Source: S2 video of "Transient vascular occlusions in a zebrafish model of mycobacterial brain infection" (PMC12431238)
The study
The authors inject Mycobacterium marinum into the caudal vein of transparent zebrafish larvae at 3 days post fertilization, as a model of tuberculous meningitis, and use live confocal imaging to study blood vessels in the brain.

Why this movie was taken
It is one of three fast-frame recordings comparing a vessel in a PBS-injected larva, an uninfected vessel in an infected larva, and an infected vessel. This is the second: the larva was infected with blue fluorescent M. marinum, but the vessel shown is classed as uninfected. Green is flk1:GFP (vascular endothelial cells); red is gata1a:DsRed (red blood cells). Single panel. The larva was anaesthetised and embedded in agarose. Acquisition is stated as 83.3 frames per second for about 10 s; the printed clock runs to 14 min 8 s, which does not fit this and probably counts frames rather than real time. The exact day after infection is not stated for this movie. Scale bar 7 µm.

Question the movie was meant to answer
How do red blood cells behave over time in an uninfected brain vessel of an infected larva?

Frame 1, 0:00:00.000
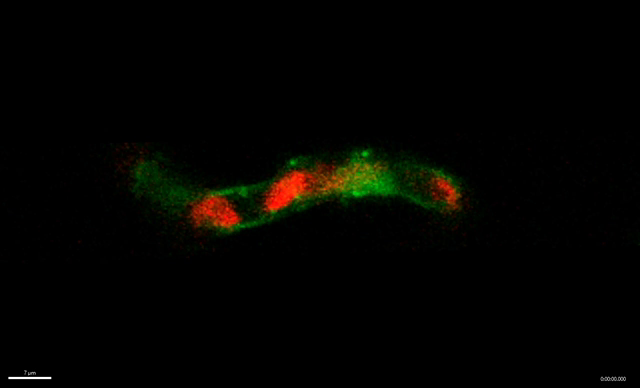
This is a brain capillary in a living zebrafish larva, a tube of thin endothelial cells (flk1:GFP) that carries nucleated, oval red blood cells (gata1a:DsRed) in plasma. Normally the heartbeat drives these cells along in pulses, and in the narrowest vessels they travel in single file, deforming as they squeeze past the wall and delivering oxygen. M. marinum injected into the caudal vein can reach brain vessels through the blood. The recording probes whether red cells still pass freely through a vessel that holds no bacteria itself, in a larva infected elsewhere, where altered heart output, upstream blockage or inflamed endothelium could still affect flow.

At this moment the capillary is open and carries blood. The endothelium lines a lumen roughly 6 µm wide, and two red cells nearly span it, separated by a dark gap of plasma. Another red cell lies near the far end, and weaker DsRed where the endothelial signal thickens suggests one more, partly out of focus. That thickening is probably an endothelial cell body or wall seen face-on as the vessel curves. No bacterial signal or packed column of red cells is evident. The slanted cell may be deformed, or skewed by moving during the scan; one frame cannot show whether blood is flowing.

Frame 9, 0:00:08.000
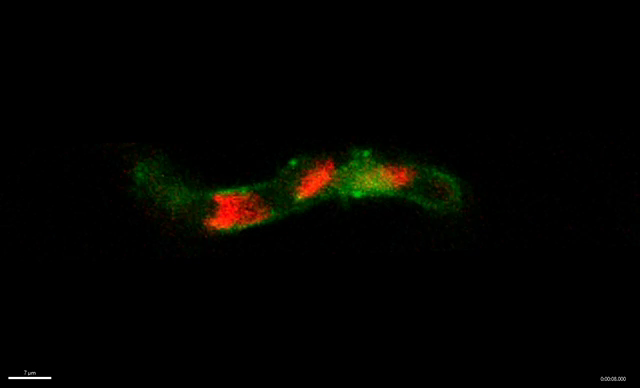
Blood is flowing through this vessel: the red cells advance together, in single file, toward the far end. The slanted cell travels about 5 µm. If each clock second is one frame at 83.3 frames per second, that is about 0.1 s, or roughly 50 µm/s. Its step is somewhat shorter in the second half, which could be the falling phase of a heartbeat pulse, but the interval is too short to tell. Ahead of it, the half-hidden cell emerges past the thick endothelial region, and the cell at the far end has left the focal plane, so neither the thickening nor the bend is blocking passage.

The rear cell now fills the lumen and has a notched trailing edge. Its front advanced more than its back, probably because it is entering focus and deforming against the wall, although two overlapping cells could look similar. The slanted cell keeps its tilt while moving under 1 µm per frame, so scan skew is an unlikely explanation.

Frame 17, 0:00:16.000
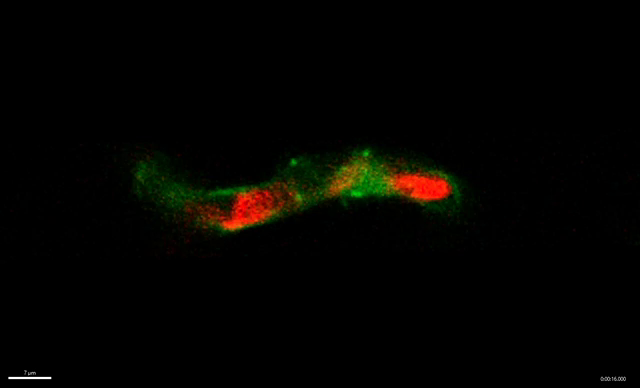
The red cells keep moving forward in single file, and another is probably following, since weak DsRed now appears in the lumen behind the rear cell. The slanted cell again covers about 5 µm, the same as in the previous interval and with no slower second half, so the falling-pulse idea loses support. On the same one-frame-per-clock-second assumption, flow stays near 50 µm/s.

The lead cell has come fully into view as a smooth torpedo about 9 µm long and 4 µm wide, aligned with the vessel and now at the bend. The slanted cell dims and blends with flk1:GFP as it enters the thick endothelial stretch, as expected if the lumen there runs out of focus behind wall seen face-on. It is following the route the lead cell just left.

The rear cell advances less, roughly 3–4 µm, perhaps because it fills a wider segment, though its uneven DsRed still allows tilt or overlap with another cell.

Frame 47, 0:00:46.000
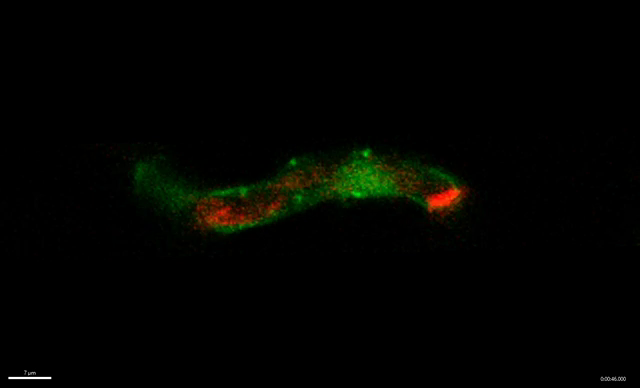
Blood flow continues, and the vessel keeps passing red cells without sticking or piling up. The lead cell leaves focus at the bend. The slanted cell crosses the thick endothelial stretch, brightens again as a compact, still-tilted cell, and follows the same exit, where only a thin slice remains in focus. This strengthens the view that the lumen turns out of the focal plane there.

The slanted cell covers about 16 µm, averaging roughly 45 µm/s if each clock second is one frame. It starts faster, near 60 µm/s, then slows to about 35; the rear cell also slows before fading into the thick stretch. Slowing in both cells revives the falling-pulse idea, though motion in depth could hide some speed, and one slowdown does not establish a heartbeat rhythm.

More red cells enter behind, separating from the rear cell, so overlap probably explained part of its uneven DsRed. Their dim, blurred signal makes them hard to count.

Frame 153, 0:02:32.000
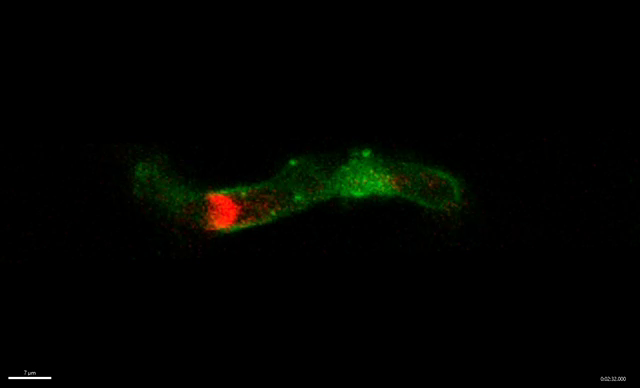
The capillary continues to pass red cells, and the set in view has turned over. If the clock counts frames, about 1.3 s has passed. At the earlier 45 µm/s a cell would travel nearly 60 µm, slightly more than the visible segment, so the bright cell now at the near end is almost certainly a newcomer. No cell stays fixed at the wall, at the thick endothelial stretch or at the bend. Spacing varies: the far segment, repeatedly occupied during the interval, now holds only faint DsRed, suggesting a plasma gap or cells out of focus.

Successive cells pass as thin streaks along one wall, as torpedoes and, now, as a short plug spanning the lumen with a rounded front. This probably reflects both deformation and different orientations of flattened, oval cells. The flk1:GFP outline hardly changes, so neither constriction nor dilation is evident.

Cells followed across the near lumen average about 50 µm/s, and flow along the segment swells and ebbs: it drops below 40 µm/s, rises to about 60, then falls to about 35 as the plug enters. The two clearest swells are about 0.35 s apart, a spacing that fits a heartbeat of two to three per second, though two swells are not yet a rhythm.

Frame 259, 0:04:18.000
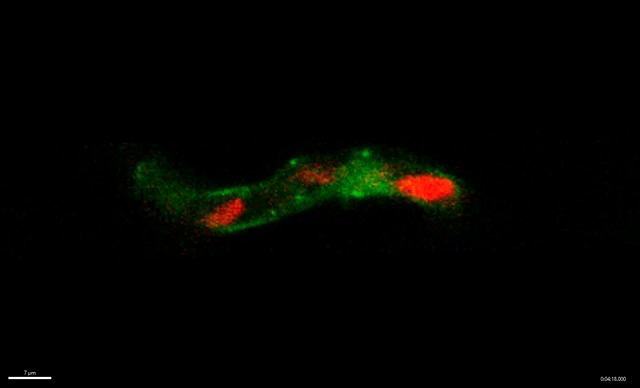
The capillary stays perfused, with red cells repeatedly replacing one another for roughly another 1.3 s if the clock counts frames. The plug-shaped cell crosses the near lumen and is gone, and no cell holds one place against the endothelium. Traffic is uneven: the near segment goes from almost no sharply focused cells to close pairs, then back to one small tilted cell with plasma ahead of it. This probably reflects irregular entry from upstream, plus cells drifting out of focus, rather than obstruction, because crowding clears each time.

Some neighbouring cells overlap or touch at an angle across the wider near lumen, so they do not keep strictly to single file. Their slanted, spindle and plug-like outlines fit flexible oval cells tumbling and deforming. One bright cell can be followed the whole way: it enters as a rounded body, tilts along one wall, passes the thick endothelial stretch and is now the torpedo about 9 µm long at the bend. It takes about 0.65 s, averaging near 55 µm/s without stopping, so one cell can show several of these outlines.

The flk1:GFP outline remains stable. Flow along the segment varies between about 37 and 60 µm/s in uneven swells, which hint at a pulse without establishing one.

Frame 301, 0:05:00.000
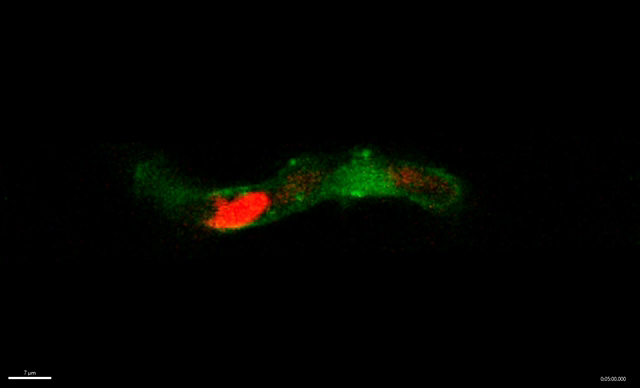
Red cells keep streaming through the open capillary, and this half-second (if the clock counts frames) again allows individual speeds. The small tilted cell crosses the near segment at roughly 40, then 60 µm/s, keeping its tilt, and fades into the thick endothelial stretch. A broad, dim cell enters behind it, its front advancing at about 45 and later nearly 60 µm/s, followed closely by a brighter one. At the bend, successive cells approach and leave focus, so the exit is not blocked.

The two near cells do not clearly speed up together, so a shared heartbeat pulse remains unproven. Zebrafish larval hearts usually beat two to three times per second, so this interval probably spans about one beat. No followed cell stops or reverses, suggesting any pulse is damped here.

The bright cell now nearly fills the lumen. Its notched rear could be bending against the wall or another cell overlapping it. The flk1:GFP outline is unchanged.

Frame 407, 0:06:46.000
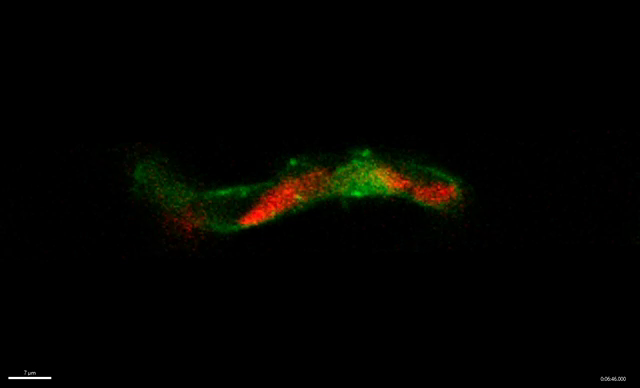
The capillary remains perfused for about another 1.3 s if the clock counts frames, and is at times more densely filled. The bright cell from before crosses the thick endothelial stretch and leaves at the bend, averaging about 50 µm/s, so the crowding behind it does not reflect a blocked exit. Red cells repeatedly occupy the near segment as rounded plugs and ovals, then form an almost continuous chain of overlapping or touching cells. That chain has moved on by the end, leaving mostly plasma there. The crowding is therefore transient, probably a cluster arriving together, rather than a fixed plug.

Plugs seen at nearly the same place are successive cells brightening where the lumen crosses the focal plane, each moving on while the next arrives. None pauses. Flow along the segment stays between about 40 and 65 µm/s, with three swells roughly 0.35–0.4 s apart, close to the beat expected of a larval heart; part of this could come from cells speeding and slowing as the lumen narrows and turns.

DsRed now spans the thick endothelial stretch into the bend, supporting a continuous lumen there. The tapered body lying against one wall is about 15 µm long, and probably two cells: a bright one came up behind and touched a dimmer one. The flk1:GFP outline is stable, with no sign of constriction.

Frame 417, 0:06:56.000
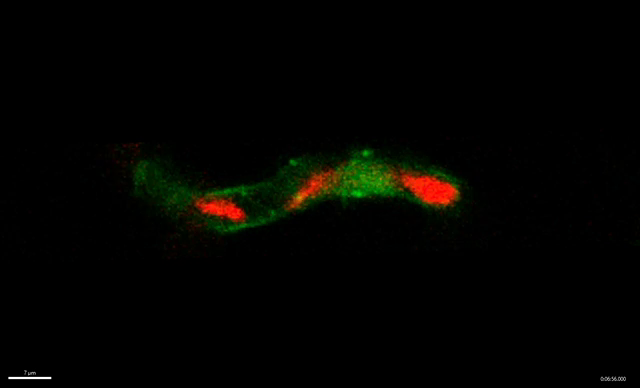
The vessel stays freely perfused, and over these roughly 0.12 s (if the clock counts frames) its red cells travel together as a spaced train. The tapered body slides toward the thick endothelial stretch, its trailing tip gliding about 8 µm along the wall, near 70 µm/s. A tip tethered to inflamed endothelium would lag while the front stretched away; this one advances throughout, so adhesion is unlikely. The body's front fades out of focus before it separates, leaving two overlapping cells possible but unproven.

A new tilted cell, about 8 µm long, brightens into focus behind it at about 60 µm/s. The plasma gap between them stays near 7 µm, showing that both move at nearly the same speed. At the bend, DsRed emerging from the thick stretch sharpens into a torpedo-shaped cell that replaces the one ahead at a similar speed, then broadens, probably by rotating or entering focus.

Flow seems somewhat faster than early on, but pulsatility remains unproven. The flk1:GFP outline is unchanged.

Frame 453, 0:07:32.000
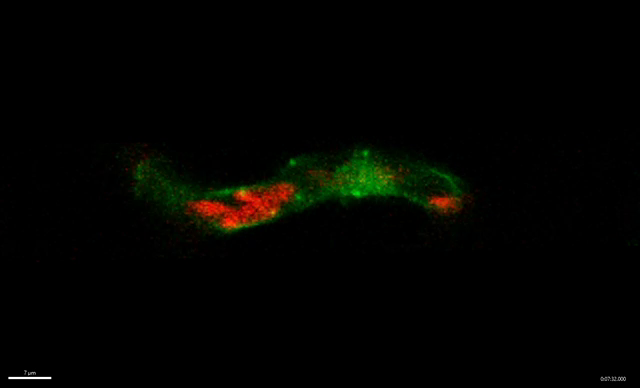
Red cells keep streaming through the open capillary, and no followed cell stalls or reverses over about 0.43 s, if the clock counts frames. The tilted cell crosses the near segment at roughly 50–60 µm/s, lengthens into a spindle over 10 µm long, then narrows and fades into the thick endothelial stretch. Lengthening could be stretching in flow, but also rotation or more of the cell entering focus.

A rounded plug follows at about 55–65 µm/s and nearly fills the lumen before elongating. The notched, branching DsRed there now is probably this cell plus a newcomer overlapping its rear, since the signal extends upstream of where the plug's trailing edge lay.

The tapered body probably passes through the thick stretch and reappears at the bend as a compact cell, which leaves focus with plasma behind it. That continuous passage argues further against adhesion or blockage. Speeds vary too little and too unevenly to reveal a heartbeat pulse, and the flk1:GFP outline holds its width.

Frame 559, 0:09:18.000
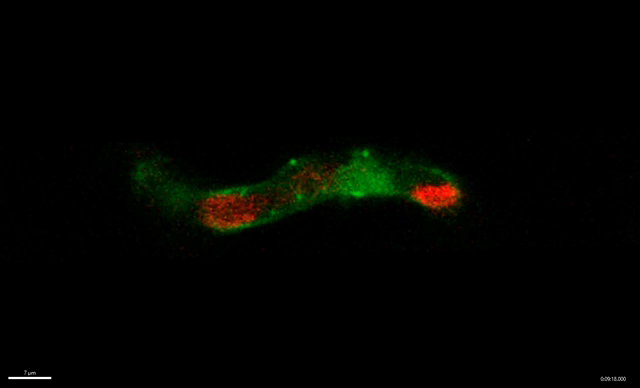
The capillary remains open, and red cells keep moving through it for about another 1.3 s, if the clock counts frames. The near segment again fills with a nearly continuous chain of touching or overlapping cells, reaching the thick endothelial stretch. The chain then clears to two cells separated by about 8 µm of plasma. This second crowding that resolves fits irregular arrival from upstream better than a developing plug. Now one rounded cell nearly spans the near lumen, its dim DsRed suggesting that it lies partly out of focus.

DsRed is present at the bend at each moment compared, but its outline changes from a small remnant to a torpedo, a compact body, a broad oval about 9 µm long, and a compact cell again. These are successive cells emerging from the thick stretch, turning and leaving focus.

The bright cell at the tail of the chain can be followed from the near lumen into the thick stretch at roughly 40–60 µm/s, averaging about 50. Flow along the whole segment dips to just under 40 µm/s while the lumen is packed, then recovers as the chain clears, so crowding may slow the cells briefly but does not stop them. The flk1:GFP outline shows no lasting narrowing or widening.

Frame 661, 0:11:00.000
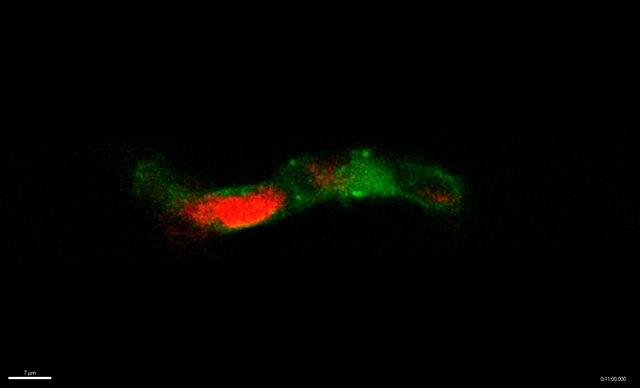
The vessel remains perfused, and its red cells turn over again in about another 1.3 s if the clock counts frames. The near segment alternates between closely spaced cells, a nearly empty stretch of plasma with one compact cell just entering behind it, and now a densely filled lumen. That compact cell crosses the near lumen at about 55 µm/s and enters the thick endothelial stretch, so the route ahead of the crowd is open. The present filling therefore more likely reflects irregular arrival than a plug forming, though whether it moves on is not yet shown.

The bright DsRed body is about 17 µm long, nearly twice the 9 µm torpedoes, and fills the lumen from wall to wall. It is two or more touching cells: a rounded one entered first and a second brightened directly behind it. They may also be well focused or rich in reporter. Faint, blurred DsRed upstream, spreading beyond the sharp wall, suggests cells arriving from another depth.

The bend is again almost empty after a compact cell and a slanted, elongated one occupied it, so the exit still clears. Flow along the segment averages about 50 µm/s and never stops, and the flk1:GFP outline shows no lasting change in width.

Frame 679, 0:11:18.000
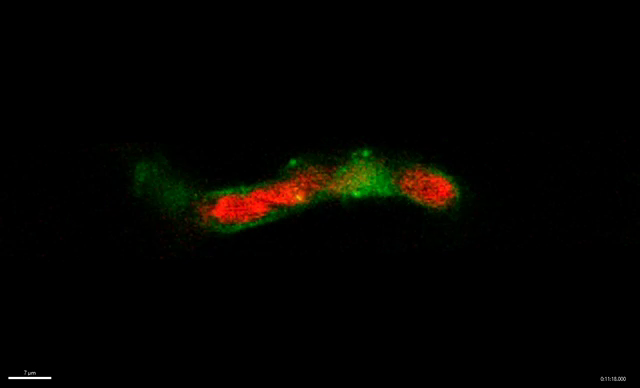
The densely filled near segment is moving cargo, not a forming plug: its red cells advance and pull apart over about 0.2 s, if the clock counts frames. The long DsRed body resolves into two cells, as suspected. A dimmer one leads into the thick endothelial stretch at roughly 70 µm/s, and a brighter one follows. The follower goes from a blunt, angular plug to a long, tapered form, with plasma now visible along one wall. That fits deformation and turning as it advances, although its lobed outline could still include another overlapping cell. Its rear shifts much less than its front, probably because more of the cell, or a newcomer, comes into focus there.

The bend empties, then receives an oval cell about 9 µm long, probably the faint one that was entering the thick stretch. If so, it crossed at about 70–80 µm/s, showing that passage is open. No cell visibly stalls, the flk1:GFP outline is unchanged, and a heartbeat pulse remains unproven.

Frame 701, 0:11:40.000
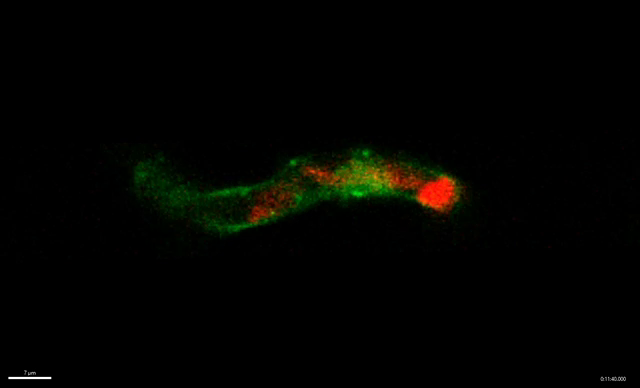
The crowded near segment clears as its red cells stream on, so the filling was again passing traffic rather than a plug. The "tapered follower" of the last note was probably two staggered cells, not mainly one deforming: it separates into two offset bodies that slide past the thick endothelial stretch, while a newcomer rounds out behind them and then tilts, leaving plasma upstream. At the bend, the oval cell fades from focus, briefly exposing open lumen, before a compact, bright cell arrives with more DsRed emerging behind it.

If the clock counts frames (about 0.26 s here), speed dips and recovers. The trailing edge of the staggered pair falls from about 75 to 30 µm/s, then rises to about 65; the newcomer quickens from about 30 to 60, and the rear of the cell at the bend also speeds up last. Flow along the whole segment follows the same course, from about 65 to 46 µm/s and back. This shared late acceleration repeats the earlier swells and fits a heartbeat pulse, but depth changes blur edges and one dip shows no rhythm. No cell stops, and flk1:GFP shows no clear change in width.

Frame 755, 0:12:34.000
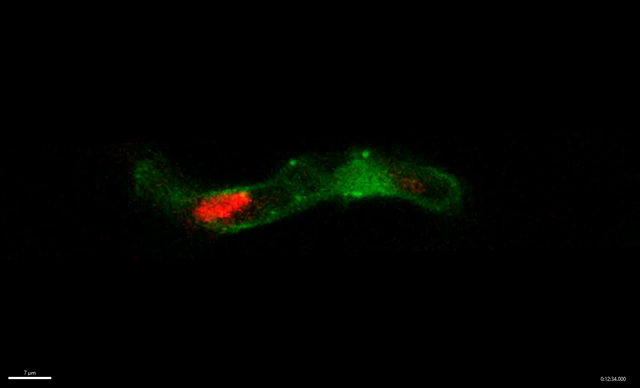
The capillary passes from crowded to sparse traffic, then receives a new red cell, over about 0.65 s if the clock counts frames. The bright cell at the bend gives way to an elongated body about 12 µm long, probably the staggered pair emerging from the thick endothelial stretch. Its front seems to advance little at first because the lumen leaves focus there; it is gone about 0.1 s later, so this was not arrest.

Successively fainter cells follow to the bend, exposing open lumen inside a continuous flk1:GFP wall; faint DsRed now marks another cell leaving the thick stretch. Upstream, only dim, narrow cells pass, probably off-focus, until a 9 µm cell brightens near the entrance at about 40 µm/s.

The few cells present travel no more slowly than usual: flow along the segment stays between about 45 and 65 µm/s, averaging about 55. The lull is therefore a shortage of red cells arriving, not slowed blood, and the wall shows no clear constriction. Speed rises and falls mildly within this range, but with so few cells it cannot settle the pulse.

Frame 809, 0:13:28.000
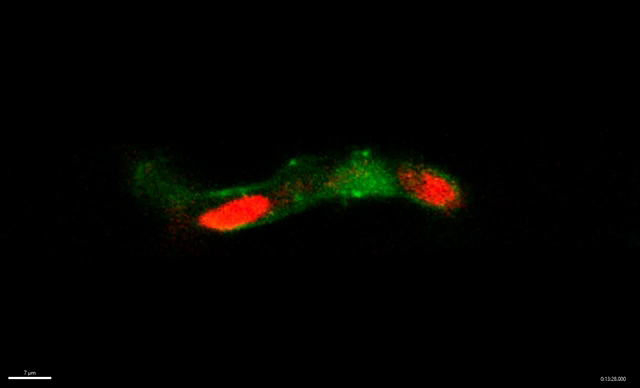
Red-cell supply picks up again after the sparse phase, so that lull was a passing gap rather than the start of an obstruction. Over about 0.65 s, if the clock counts frames, the cell near the entrance becomes part of a body about 14 µm long, probably with an overlapping neighbour. The body slides toward the thick endothelial stretch at roughly 55–75 µm/s. A dimmer plug follows at about 50 µm/s, trailed by faint cells.

The bend briefly empties, then DsRed reappears through the thick stretch and a torpedo emerges. It is probably the leading cell, which would have crossed at about 65 µm/s, so passage remains open.

A bright, smooth cell about 12 µm long now occupies the near lumen, probably one cell elongated along the flow. It is much brighter than cells just seen there, through better focus or more reporter.

No followed cell stops, and speeds show no clear shared dip over roughly one to two expected beats. This weakens the pulse hint, though brief changes could be missed. The flk1:GFP outline keeps its width.

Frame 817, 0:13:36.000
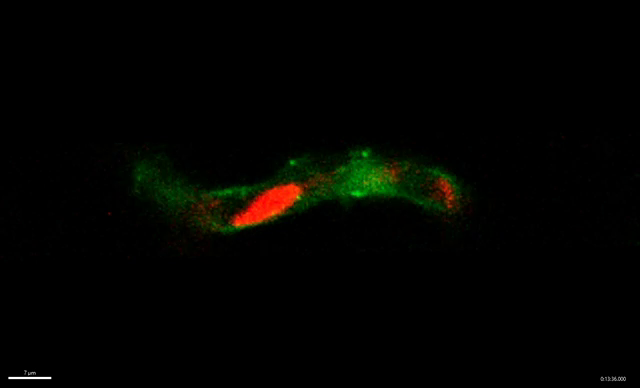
Blood keeps streaming at close to its recent pace, and the bright red cell behaves as a single flexible cell. Over about 0.1 s, if the clock counts frames, its front and rear each advance 5–6 µm (roughly 55–60 µm/s), and its smooth outline never splits, supporting the earlier one-cell reading. It stays about 12–13 µm long while tilting as the lumen turns toward the thick endothelial stretch. Its rear tapers along one wall, and plasma opens on the other side. This probably combines rotation with deformation; the tapered rear keeps pace with the front, so it shows no sign of being held by the endothelium.

Ahead, dim DsRed shifts through the thick stretch toward the bend as the torpedo there shrinks to a thin remnant, probably leaving focus with the turning lumen. Faint DsRed advances behind the bright cell, so supply continues. The rear moves slightly faster late, but the front does not, giving no evidence of a shared pulse. The flk1:GFP outline is unchanged.

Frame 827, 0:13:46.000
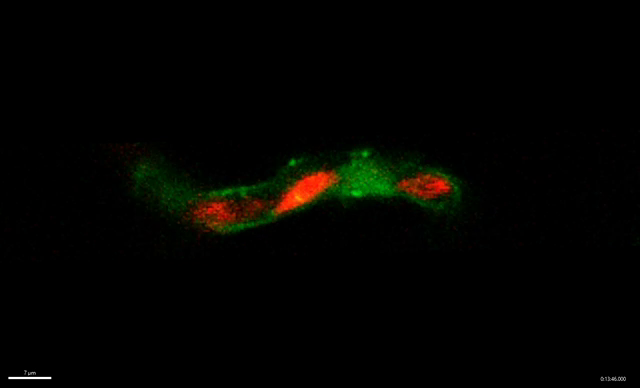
The vessel keeps carrying red cells without arrest, and the bright cell slides past the endothelium rather than being held by it. Over about 0.12 s, if the clock counts frames, its rear advances about 7 µm and its front about 6 µm (roughly 50–60 µm/s). A small fixed flk1:GFP speck, probably on the wall, stays put while the cell passes over it. The cell shortens only slightly and keeps its tilt as its front reaches the thick endothelial stretch, so flow carries it with little further deformation.

At the bend, the previous remnant leaves focus and the dim DsRed from the thick stretch emerges as a 9 µm torpedo. Upstream, a dim cell fills in behind the bright one, and a brighter patch at its rear is probably another newcomer.

The bright cell's rear and the torpedo's front both slow, but the bright cell's front and the dim follower show no sustained slowing, so the pulse remains unproven. The flk1:GFP outline is unchanged.

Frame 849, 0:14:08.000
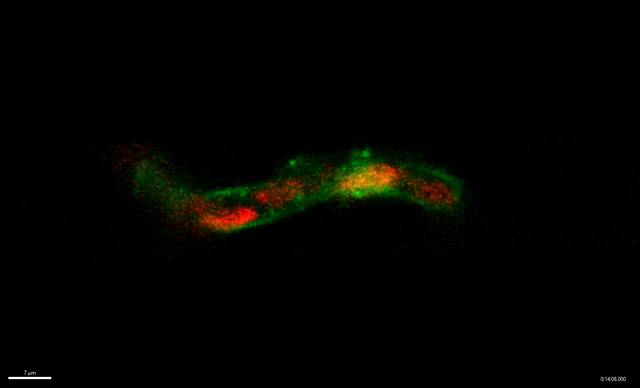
The vessel is still carrying red cells when the recording ends. Over about 0.26 s, if the clock counts frames, the bright cell's front and rear each advance about 10 µm into the thick endothelial stretch. DsRed overlapping flk1:GFP supports a lumen running beneath wall seen face-on. At the bend, the torpedo shrinks and leaves focus, and a dim cell takes its place.

Behind them, the rounded newcomer separates into two probable staggered cells. The dimmer one, along one wall, moves at roughly 35–40 µm/s, while the brighter one, along the other, advances at only about 20 µm/s. Wall drag, position within the flow or changing focus could explain the lag. Its front keeps moving, so arrest is not evident. Faint DsRed upstream suggests continuing supply.

The bright cell averages about 40 µm/s, slower than before, compatible with a falling pulse but not proof. Throughout the movie, crowding clears without lasting plugs, and flk1:GFP shows no clear constriction. This supports preserved passage here, although normal flow would require comparison with the PBS larva.

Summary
This brain capillary is a tube of endothelial cells (flk1:GFP) around a lumen about 6 µm wide. Flow from the heart carries flexible, oval red cells (gata1a:DsRed) through it in plasma. If the clock counts frames, the movie lasts about 10.2 s.

Red cells moved forward throughout, at about 50 µm/s on average; flow along the segment stayed between about 35 and 70 µm/s. From 0:00 to 0:46 they passed the thick endothelial stretch and left focus at the bend. Supply was uneven: touching or overlapping cells crowded the near lumen before 6:46, before 9:18 and at 11:00, and cleared each time. Flow was fastest as the 11:00 crowd moved off. A sparse phase before 12:34 ended by 13:28; its few cells were not slowed. Cells appeared as plugs, torpedoes and tapered forms, probably through deformation, rotation and overlap. From 13:28 to 14:08 one bright cell slid from the near lumen into the thick stretch, slowing to about 40 µm/s, while a follower lagged near 20 µm/s. The endothelial outline showed no clear constriction or dilation.

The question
In this vessel red cells keep moving in one direction, tumbling and deforming, sometimes in spaced trains and sometimes in crowded groups. No followed cell stopped, reversed or stuck to the wall, and several were followed from the entrance to the thick stretch or the bend. In the companion movie of an infected vessel, by contrast, red cells beside the bacteria stay in place for the whole recording. The movie therefore answers the question clearly for continued passage, but only partly for flow quality. In the companion PBS vessel, cells move about three times faster when counted in cell lengths (about 17 against 5–6 per second), with strong pulses. That could mean slower flow here, or simply a different vessel or larva. Speeds depend on the frame rate, which the PBS movie's own clock supports, and focus changes hide some cells. One vessel over 10 s cannot show that flow is normal or typical.

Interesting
1. Red cells arrive in clusters and gaps, yet they travel at nearly their usual speed during the gap before 12:34. The gap is therefore fewer cells, not slower blood. Uneven splitting at upstream branches, or intermittent upstream hindrance by infection, could cause this; the PBS vessel also has empty spells, so infection need not be the cause. Counting cells at this vessel and its upstream branches, in infected and PBS larvae, would test it.

2. Speed swells and ebbs weakly, about 2.3 times per second, and the vessel wall trembles at nearly the same rate. Larvae of two to three days, with or without tricaine, have about 130–137 heartbeats per minute, or 2.2–2.3 per second (PMC13498993), so this is probably the heartbeat. The evidence is modest, because the swells are irregular and changes of focus and lumen shape also alter apparent speed. The PBS vessel pulses much more strongly, about 4.4 times per second. The pulse here may be damped by position in the vascular bed, anaesthesia or infection. Recording the heart together with the vessel would show which.

3. A thick flk1:GFP stretch stays in place while red cells pass it, at 14:08 with DsRed overlapping it. Cells clear enough to follow cross it at about 40–75 µm/s, much as elsewhere, so it does not visibly hold them up. It is probably an endothelial cell body or wall seen face-on; a local swelling is possible. A nuclear endothelial reporter with a z-stack would identify it.

